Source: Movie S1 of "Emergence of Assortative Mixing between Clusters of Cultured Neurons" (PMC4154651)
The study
The authors grow dissociated embryonic rat cortical neurons on glass without adhesive proteins, so that the neurons aggregate into compact clusters linked by filaments containing axons. They record activity by calcium imaging, use it to infer functional connections between clusters, and compare these cultures with evenly spread ones.

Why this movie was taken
It is the representative recording of one clustered culture. The neurons are loaded with the calcium dye Fluo-4 (grey scale, brighter when calcium rises as neurons fire). The round objects are clusters of neurons. Nothing is stimulated during the recording; inhibitory (GABA) synapses are blocked with bicuculline, so only excitatory connections are active. Single panel, inverted fluorescence microscope, room temperature. A clock in seconds is printed at top left, running from 0 to 298 s; 500 frames, so about 0.6 s per frame on average; played 15 times faster than real time. No scale bar is visible in the frames supplied.

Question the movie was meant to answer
Does the fluorescence of the clusters change without stimulation, and if so, in which clusters, when, and with what relation between clusters?

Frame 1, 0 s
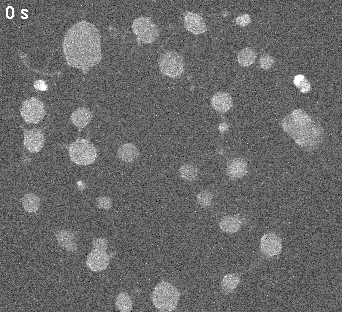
Cortical neurons that found little to stick to on bare glass have pulled together into about thirty compact clusters, ranging from small clumps to two very large aggregates. In these cultures, bundled axons link the clusters. Here they are mostly too thin or dim to resolve, apart from a faint curved strand near the large upper-left cluster and short bridges between some neighbours.

When neurons fire, calcium enters through voltage-gated channels and NMDA receptors, and Fluo-4 brightens. The raised calcium is cleared more slowly than a spike lasts, so the dye reports bursts rather than single action potentials. Dense recurrent excitation probably makes each cluster fire as a unit, and with bicuculline blocking GABA-A receptors, fast inhibition cannot restrain that firing or its spread along axons. The recording asks whether clusters ignite on their own, and whether one cluster's activity is followed by its neighbours'.

At 0 s most clusters show similar, moderate fluorescence, compatible with resting calcium, but one frame cannot separate rest from activity, because dye loading and cluster thickness also set brightness. A few small bodies are much brighter, notably the pair above the large right-hand aggregate and one beside the left-hand clusters. They may be damaged cells with lasting high calcium, or heavily loaded ones; a burst would fade over the coming seconds.

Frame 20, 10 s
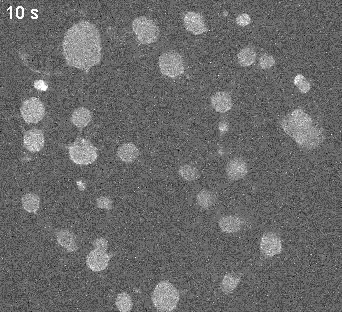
The paired small clusters above the large right-hand aggregate are losing calcium: both partners dim gradually over the 10 s, and the upper one still outshines the lower. The large aggregate and several clusters along the right side and lower right also sink slightly and then level off, while the left-hand and top-centre clusters hold steady. The decline is thus regional, which fits the tail of a burst that these right-hand neurons shared a few seconds before recording began, and makes lasting damage or heavy dye loading less likely for the pair. Bleaching would have dimmed every cluster. The bright body beside the left-hand clusters stays bright, though it sits near the display's ceiling, which would hide small changes; it still fits a damaged or heavily loaded cell.

The decline probably reflects pumps and exchangers moving calcium out of the cytosol or into stores, slowed by room temperature and possibly by residual firing.

No cluster ignites in this interval, so even without GABA-A inhibition, activity is not continuous across the network.

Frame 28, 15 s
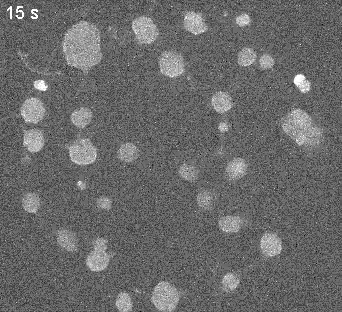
About fifteen clusters fire together without stimulation. At 11 s, within one frame (about 0.6 s), calcium jumps in a connected-looking chain: three clusters at the top centre, the right-hand clusters including the large aggregate and the small pair above it, and those running down to the lower right. The left-hand clusters, the large upper-left one and those at the bottom stay at rest, so the burst recruits a subset of the network rather than the whole culture. Two dim clusters in the chain rise much less than their neighbours; if this group had fired shortly before recording, as its fading calcium suggested, their synapses may still have been recovering.

Strands between some active neighbours, notably the lower-right two, brighten at the peak, which suggests calcium also rose in their axons. Probably glutamatergic excitation crosses these axons and recurrent synapses ignite each cluster; the rise is too fast here to say which led.

Most members lose half their calcium in under two seconds and are close to baseline by 15 s. The pair stays bright, with slower clearance or prolonged firing, which supports reading its earlier dimming as the tail of a previous burst.

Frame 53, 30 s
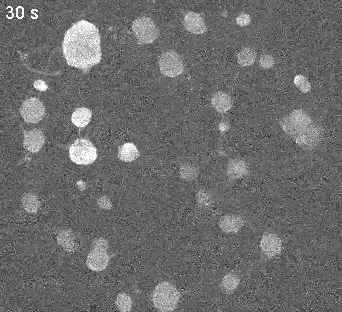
A second, separate group of neurons ignites without stimulation, and its largest member goes first. After more than 10 s of quiet, calcium jumps at about 30 s in the large upper-left cluster while its partners are still at baseline; one frame later (about 0.6 s) the two stacked clusters below it and their neighbour toward the centre jump together. All four sat out the first burst. The order suggests that excitation spread out of the large cluster, although an unseen shared input reaching it first would look the same. A clear bridge joins the stacked two, and a very faint strand runs from the tip of the large cluster toward the upper one, so axons probably link all three.

The first group does not follow, and neither do the two leftmost clusters, although they lie close by, so proximity alone does not decide who fires. Connections to these clusters may be weak or absent; the first group could also still be recovering from synaptic depression.

Meanwhile the small pair above the right-hand aggregate clears calcium over about 15 s, while the body beside the left-hand clusters stays bright, still fitting damage or heavy loading.

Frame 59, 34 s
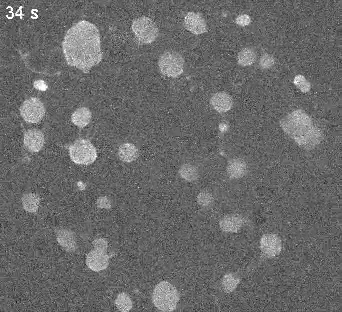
The second group's burst is ending. Its four clusters lose calcium together between 30 and 34 s, with most of the fall in the first two to three seconds. The sharp rise and slower decline fit brief synchronous firing, after which each neuron's pumps and exchangers clear its calcium. The huge upper-left cluster declines about as fast as the much smaller one toward the centre, so aggregate size does not obviously set the rate, as expected if each cell clears its own load. The lower stacked cluster stays brightest, through residual calcium or heavier dye loading.

With GABA-A inhibition blocked, something else must stop the firing, probably depletion of glutamate vesicles and calcium-activated potassium currents; these frames cannot distinguish them.

No other cluster ignites during the decay. The two leftmost neighbours and the first group stay at rest, so this burst remains confined to its own group, although one event cannot show whether that boundary is permanent.

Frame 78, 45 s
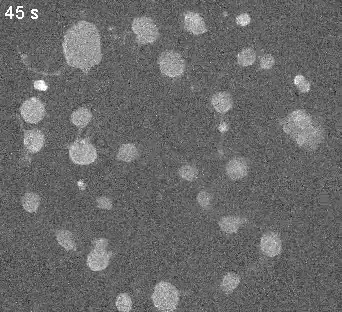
The network is between bursts, and the second group's neurons are finishing their recovery. All four clusters keep losing calcium, but far more slowly than in the first seconds after the peak: the large upper-left cluster, the upper stacked one and the neighbour toward the centre sink gently, with little further change after about 40 s. This slow tail probably reflects pumps working at low calcium, mitochondria releasing what they took up, or sparse residual firing; brightness alone cannot separate these.

The lower stacked cluster also dims but remains brighter than its partners, so heavier dye loading or greater thickness now explains its lead better than residual calcium alone.

No cluster visibly ignites. The first group has now been quiet for about 30 s since its burst at 10 s, so without GABA-A inhibition its neurons still fire only intermittently. They may be rebuilding vesicle stores and excitability, or simply awaiting enough chance firing to ignite again.

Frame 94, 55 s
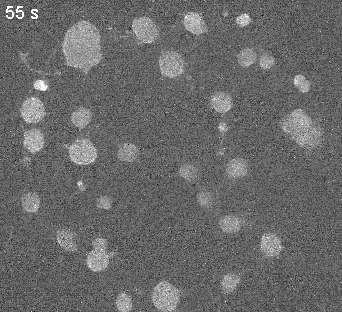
The second group fires again about 16 s after its first burst, and this time the two leftmost clusters, which sat out before, follow it. At 46 s calcium jumps in the large upper-left cluster, the stacked two and their neighbour toward the centre; one frame later (about 0.6 s), as those four begin to clear calcium, the leftmost pair jumps. The order suggests that excitation reached the pair from the second group, although a shared unseen input remains possible.

The four respond about as strongly as in their first burst, so 16 s was enough for their synapses and excitability to recover. Each burst therefore looks nearly all-or-none, as expected when recurrent excitation drives a cluster to its ceiling once ignited.

This corrects my suggestion that connections to the leftmost pair might be absent: a link probably exists but transmits only sometimes.

The four are near baseline by about 52 s, while the leftmost pair remains slightly raised at 55 s. The first group and bottom clusters stay quiet, so group membership varies, yet spread remains limited.

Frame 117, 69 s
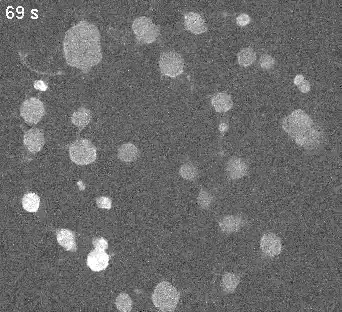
A third group of neurons ignites without stimulation. At 69 s, within one frame, calcium jumps in five lower-left clusters that had been silent since the recording began: the round one at the left, the small one opposite it, the oblong one below, and the touching pair. No leader is visible among them. Faint signal between the round and oblong clusters may be calcium in connecting axons, but it is barely above noise.

Their fluorescence rises strongly, perhaps because more than a minute of quiet let vesicle stores and excitability recover fully; dye loading could also contribute.

The two clusters at the bottom edge stay at rest, so my grouping of "bottom clusters" was too broad. The second group does not join, although its occasional partners, the leftmost pair, now nearly back to baseline, lie just above, and the first group remains quiet. Bursting therefore arises separately in at least three groups, consistent with strong coupling within groups and weaker or less reliable coupling between them.

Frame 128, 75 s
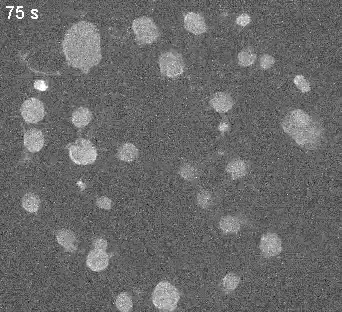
The burst in the third group is followed by firing outside it. When its five clusters are near peak at 69 s, their neighbours are still at baseline; one frame later (about 0.6 s), the two stacked clusters, the one toward the centre and the large bottom-edge cluster ignite. Recruitment on two sides of the third group favours spread from it over coincidence, though a shared unseen input remains possible.

At this frame rate the true lag could be anywhere from near zero to about 1.2 s. In patterned cortical clusters, delays between neighbours average tens of milliseconds, up to 200 ms, and reflect the time the receiving cluster needs to recruit its own neurons (PMC4841573), so a build-up to threshold could explain the delay here.

The large upper-left cluster, which led the stacked pair near 30 s and fired with it at 46 s, does not join, so the stacked pair can ignite without it; nor do the leftmost pair or the smaller bottom-edge cluster join. My reading of separate bursting was therefore premature: groups can recruit one another, but incompletely.

Most calcium falls within two to three seconds, with slight residual elevation in several clusters at 75 s.

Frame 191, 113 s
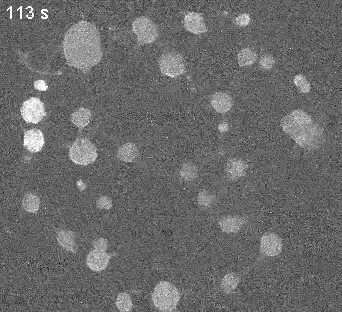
Two separate bursts break the quiet that followed the firing near 70 s. First the large bottom-edge cluster ignites at 101 s; in that same frame the touching pair of the third group has only begun to rise, and about 0.6 s later all five third-group clusters are strongly raised. Near 70 s the bottom-edge cluster had instead fired after this group, so the lead between them can reverse, as expected of two-way excitatory coupling. The partial rise in the touching pair, its nearest neighbour in the group, suggests that it was recruited first. Calcium falls mostly within two to three seconds.

The stacked clusters and their neighbour toward the centre, which followed the third group near 70 s, do not join, although they have rested for over 30 s. Transmission to them is therefore unreliable.

The leftmost pair then ignites on its own at 112 s, about 66 s after its last burst, and is strongly raised at 113 s. Matching timing in both events suggests tight mutual excitation, probably through axons across the narrow gap between them. The second group, which the pair followed at 46 s, stays at rest. A lag of some 10 s makes the third group an unlikely trigger for the pair.

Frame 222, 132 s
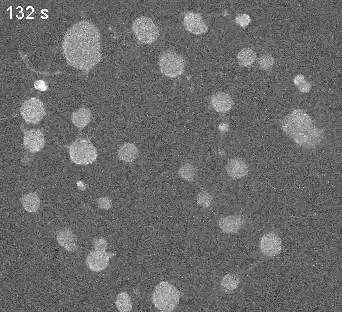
The leftmost pair is recovering, and its burst has recruited no one. Both clusters lose calcium together, with most of the fall by 116 s and a much slower decline until about 123 s, after which they change little. This repeats the fast-then-slow clearance of the second group, and the matched decline suggests that firing stopped in both at about the same time.

The stacked clusters, the large upper-left one and the neighbour toward the centre stay at rest throughout. A delayed response is not seen either, although followers in earlier bursts needed only about a frame. At 46 s the second group fired first and the pair followed, whereas near 30 s the group fired and the pair did not; now the pair has fired and the group has not. Weak coupling that only sometimes reaches the partner's ignition threshold fits these events, and it may act mainly from the group toward the pair, though one solo burst cannot establish direction.

No other cluster visibly ignites, and the first group's long silence since 11 s continues.

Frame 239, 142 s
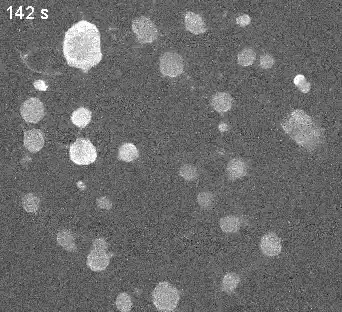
The first group ends about two minutes of silence with a second spontaneous burst. Between 132 and 133 s, calcium jumps in the right-hand clusters, including the large aggregate and the small pair, and along the chain to the lower right, while three clusters near the top centre stay at rest. Two dim clusters in the chain rise about twice as much as they did at 11 s. That burst probably came only seconds after one before the recording, so synaptic depression or lingering potassium currents may have held them back then. Most members approach baseline by 137 s. The small pair again clears calcium slowly, so this is a repeatable property of its cells, through weaker extrusion or longer firing.

The second group then ignites at about 142 s: the large upper-left cluster, the stacked two and their neighbour toward the centre, the same four as near 30 s, again without the leftmost pair. This time all four rise within one frame, with no visible leader. The large cluster, silent for about 95 s, rises only slightly more than in its earlier bursts, consistent with nearly all-or-none ignition.

A gap of about 9 s between groups is far longer than the one-frame lags seen earlier, so the second burst was probably separate.

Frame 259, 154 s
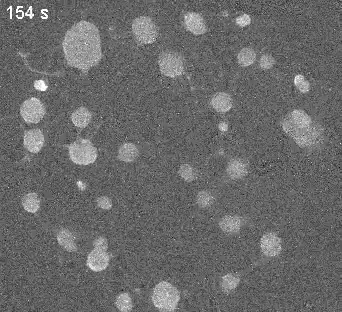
The third group fires its third burst, about 45 s after its last, while the second group is still recovering. The large upper-left cluster, stacked pair and neighbour toward the centre lose most of their calcium by 146 s. Then at 147 s calcium jumps, within one frame, in the same five lower-left clusters as before, together with the large bottom-edge cluster; the smaller one beside it stays at rest. Most are near baseline by 154 s.

The large bottom-edge cluster has now fired with this group three times, once following, once leading and once with it, which supports two-way coupling; setting it apart at 69 s was too strict.

The stacked clusters and their neighbour toward the centre, which followed this group near 70 s, do not. They had fired only about 5 s earlier, so depleted vesicles or lingering potassium currents could have kept them below threshold. But they also failed to follow at 102 s after more than 30 s of rest, so unreliable transmission is at least as good an explanation. The second group's burst is an unlikely direct trigger: the gap is several seconds, and its two earliest bursts recruited none of these clusters.

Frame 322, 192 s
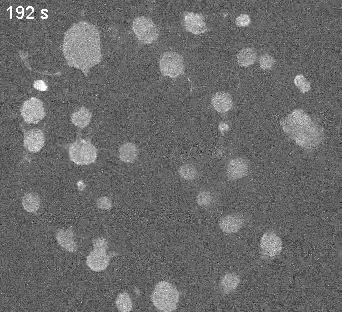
Two groups fire separately. At 175 s, about 28 s after its last burst, the third group ignites at full strength: calcium jumps within one frame in all five lower-left clusters, about as high as before, so under half a minute of rest restores their response. For the first time the large bottom-edge cluster stays at rest, showing that its coupling to this group is unreliable too. The stacked clusters and their neighbour toward the centre, rested for over 30 s, again do not follow. Only the round cluster is still clearly raised at 179 s.

The leftmost pair then ignites alone at 184 s, about 71 s after its last burst, and is almost back to baseline by 192 s. The stacked clusters, the large upper-left one and the neighbour toward the centre show no rise. This second solo burst supports tight coupling within the pair and only unreliable coupling to the second group. Its intervals, about 66 and 71 s, hint at a slow recovery process setting the pace, but three bursts cannot establish a rhythm. The third group fired 8 s earlier here and about 10 s earlier before 112 s, but the pair ignored its bursts at 69 and 147 s, so a causal link is doubtful.

The first group shows no new burst.

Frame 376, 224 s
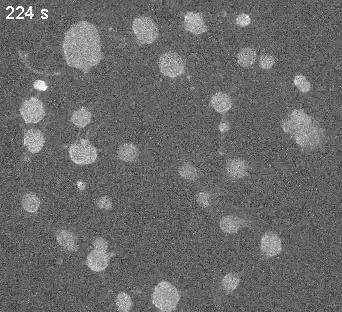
The whole network is silent: no cluster's calcium rises between 192 and 224 s, and the leftmost pair, the last to fire at 184 s, stays at the baseline it had nearly regained by 192 s. Bursts here leave residual calcium for several seconds, and no such tail appears in any cluster.

This quiet shows that time since the last burst does not by itself fix when a group fires. The second group has now rested for about 80 s, yet it previously refired after as little as 16 s. Its vesicle stores and excitability have probably recovered, so it may simply be waiting for enough chance firing to coincide and start recurrent excitation. With GABA-A inhibition blocked, the silence points to scarce triggers rather than fast inhibition, though slow potassium currents or synaptic depression may still contribute. In evenly spread cortical cultures under bicuculline, burst timing likewise fits chance ignition after a refractory period (PMC3795681).

The bright body beside the left-hand clusters remains bright, further favouring damage or heavy loading over a burst.

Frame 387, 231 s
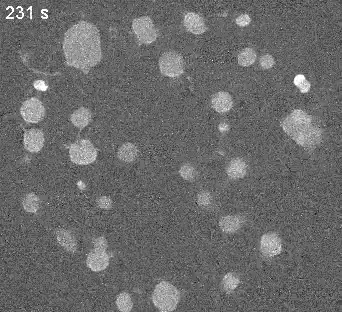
The first group ignites for the third time, ending the network-wide silence about 92 s after its previous burst. Between 224 and 225 s calcium jumps together in the right-hand clusters, the large aggregate and the chain to the lower right, too fast to show a leader. The strand between the lower-right two again becomes visible, probably from calcium in their axons. The top-centre clusters and the other groups stay at rest, so nearly the same set has now fired three times, good evidence for strong coupling within it. Its intervals, about 122 and 92 s, argue against a strict clock.

Most members lose the bulk of their calcium by 228 s, whereas the small pair's upper partner is still very bright at 231 s. The partners looked similar at rest, so its lead reflects a larger or longer calcium rise rather than heavier dye loading alone. The same pattern at 0 s strengthens the reading of a burst just before recording.

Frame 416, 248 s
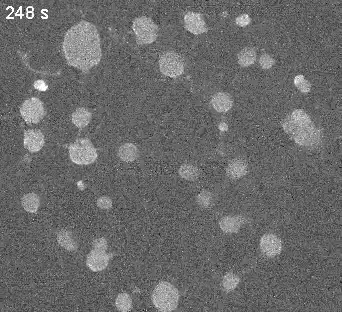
The first group has finished recovering everywhere except in the small pair, where calcium is still being cleared. The large aggregate and the chain to the lower right change little after about 234 s, while the pair's upper partner dims smoothly until roughly 242 s and then levels off, only slightly brighter than the lower one. That small remaining lead confirms that most of the excess at 231 s was calcium rather than dye loading.

Because the group's other clusters are already quiet, continued network drive is an unlikely cause of the slow decline. Weaker extrusion or a larger calcium load fits better. Near-saturated Fluo-4 could also prolong the apparent decay, since bound dye responds little until calcium has fallen substantially.

No other cluster visibly ignites, so this burst, like the group's previous two, recruited no other group within seconds. The second group has now been silent for over 100 s, further evidence that recovery alone does not trigger firing.

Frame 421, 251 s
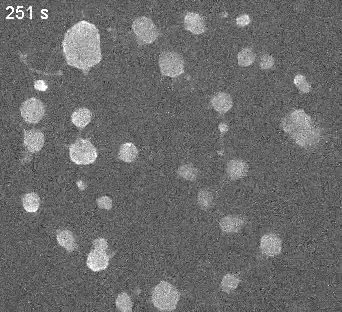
The second and third groups ignite together, the widest recruitment on the left side so far. Between 248 and 249 s calcium jumps in the large upper-left cluster, the stacked two, their neighbour toward the centre and all five lower-left clusters, within one frame, so no leader is visible. Chance alignment this tight is unlikely when bursts are tens of seconds apart, so excitation probably crossed between the groups, though shared unseen input remains possible.

The second group has now rested about 107 s, against about 5 s when it stayed out at 147 s. But rest alone does not explain the difference: its stacked clusters followed the third group near 70 s after about 23 s of rest, yet not at 102 or 175 s after over 30 s. Transmission between the groups therefore looks unreliable even without GABA-A inhibition, whereas in patterned cortical clusters blocking inhibition made it highly consistent (PMC4841573).

The leftmost pair and the first group stay at rest. So does the large bottom-edge cluster, as at 175 s.

Calcium is already falling in all nine by 250 s. By 251 s the small lower-left cluster is near baseline, while the large upper-left one remains clearly raised.

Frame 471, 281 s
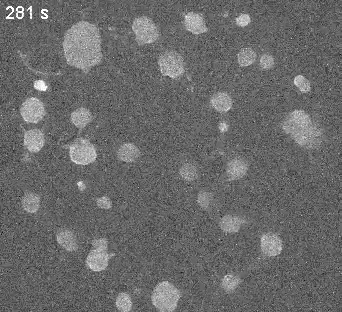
The second and third groups finish clearing the calcium from their joint burst, then stay quiet. The large upper-left cluster, the neighbour toward the centre and the round lower-left cluster lose most of their remaining excess by 256 s, decline slightly until about 266 s, then change little. This resembles their earlier recoveries, so igniting together did not obviously prolong firing or clearance. Nor did the two groups re-excite each other, even without GABA-A inhibition; synaptic depression and slow potassium currents probably left both too refractory for activity to reverberate. The lower stacked cluster again settles brighter than its partners, as expected from dye loading or thickness.

No other cluster clearly ignites. The leftmost pair has now rested nearly 100 s since its burst around 185 s, so the 65 to 70 s pacing I suggested does not hold. Recovery probably permits its next burst, while chance firing or input from other clusters decides when it comes.

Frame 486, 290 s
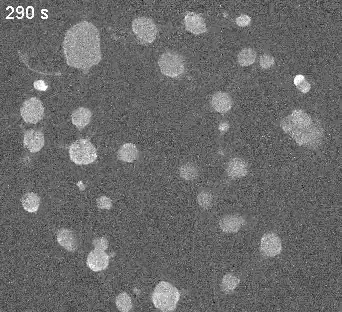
The first group ignites a fourth time, and about 5 s later a left-side network fires in sequence. Between 281 and 282 s calcium jumps in the large right-hand aggregate, the small pair and the chain to the lower right, with strands between chain members visible again, while the top-centre clusters stay at rest. The group's intervals, about 121, 92 and 57 s, shorten but are too few to show a trend.

Most members are near baseline when, at 286 s, the five third-group clusters and the large bottom-edge cluster ignite together; one frame later (about 0.6 s), the stacked two and their neighbour toward the centre follow. This repeats both the combination and the lower-left lead seen near 70 s, which favours spread from the third group over coincidence, although shared input could also impose that order. The stacked two rise less than in earlier bursts, perhaps because recruitment was weaker. The large upper-left cluster does not join its partners, suggesting a weaker link or higher threshold. The 5 s gap makes direct triggering by the first group unlikely.

By 290 s the left side has cleared most of its calcium, whereas the small pair's upper partner remains very bright, repeating its slow clearance.

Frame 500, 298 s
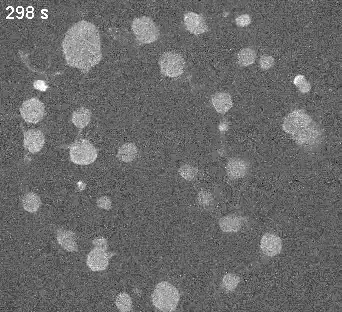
The large upper-left cluster ignites alone, about 4 s after its usual partners. Its calcium jumps at 291 s, as strongly as in its shared bursts, falls mostly by 294 s and is near baseline by 298 s. Residual excitation from its partners may have slowly built to threshold inside this aggregate, or it may have ignited by chance; one event cannot decide. Either way, its neurons can sustain a full burst without partners firing simultaneously, which fits its ability to ignite ahead of them, as it did near 30 s.

The stacked clusters and their neighbour toward the centre do not re-ignite, probably because depleted synapses and potassium currents left them refractory. The small pair's upper partner clears calcium slowly again.

Over the recording, clusters fired without stimulation in recurring but variable combinations. Recurrent excitation within clusters and unreliable coupling between them would explain this, although timing alone cannot prove direct connections.

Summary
Cortical neurons pulled into about thirty compact clusters, joined in places by visible strands that probably carry axons. Each active cluster fired as a unit: Fluo-4 jumped within about a frame (0.6 s), then fell mostly over two to three seconds with a slower tail as calcium was cleared. Recurrent glutamatergic excitation probably ignites a cluster, while synaptic depression and potassium currents probably end the burst, since GABA-A inhibition was blocked.

The right-hand group and its lower-right chain fired at about 11, 132, 225 and 282 s, and its fading calcium at 0 s points to a burst just before recording; the top-centre clusters joined only at 11 s. The upper-left group fired near 30, 46, 69, 142, 249 and 287 s; its large member missed the 69 s burst and fired late, alone, at 291 s. The lower-left group fired at 69, 102, 147, 175, 249 and 286 s, with the large bottom-edge cluster in four of these (69, 101, 147, 286 s). The leftmost pair followed the upper-left group at 46 s, then fired alone at 112 and 184 s. Between bursts clusters returned near baseline; the longest gap without any ignition ran from 184 to 225 s. No burst recruited the whole culture.

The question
Yes: clusters fired without stimulation, intermittently and in recurring but variable combinations. The movie answers whether, which and when clearly, and the relation between clusters only partly. Repeated co-firing shows a stable right-hand group. On the left, groups fired separately (30, 102, 142, 147, 175 s) or together (69, 249, 286–287 s). One-frame orders are resolved in five events: the large upper-left cluster ahead of its partners (30 s), the upper-left group ahead of the leftmost pair (46 s), the lower-left group ahead of the stacked clusters and their neighbour (69 and again 286–287 s), and the bottom-edge cluster ahead of the lower-left group (101–102 s), although it followed that group at 69 s. Other onsets share a frame, so their leaders are unresolved. Repeated order suggests functional coupling but cannot prove direct axonal connections or exclude unseen shared input.

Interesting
1. The small pair cleared calcium slowly after every right-hand burst, taking 7 to 10 s to lose half its signal against under 2 s in its group; the upper partner was slowest. Its cells may extrude calcium weakly, take up more, or saturate Fluo-4. The brightest pixels are clipped, which hides the early fall, but the later decline is also slow. The slowness is well supported, the cause is not. A low-affinity or ratiometric dye with patch recording would separate these.

2. Coupling between the left groups is unreliable, and rest does not explain it. Upper-left clusters fired with the lower-left group after about 23, 107 and 38 s of rest (69, 249, 287 s), but not after about 32, 5 and 33 s (102, 147, 175 s). Only the 147 s failure fits refractoriness well. In patterned cortical clusters, blocking inhibition made transmission highly consistent (PMC4841573), so sparse or weak links are a possible cause here. Confidence is moderate, from six events. Stimulating one group at set delays after the other's burst would test it.

3. The large upper-left cluster led its partners at 30 s, missed the 69 s burst and fired about 4 s late at 291 s, always with a similar rise. It may have a high threshold but ignite itself, integrate input slowly, or have fired by chance; confidence is low. Longer, faster imaging and cutting its connecting strands would help decide.

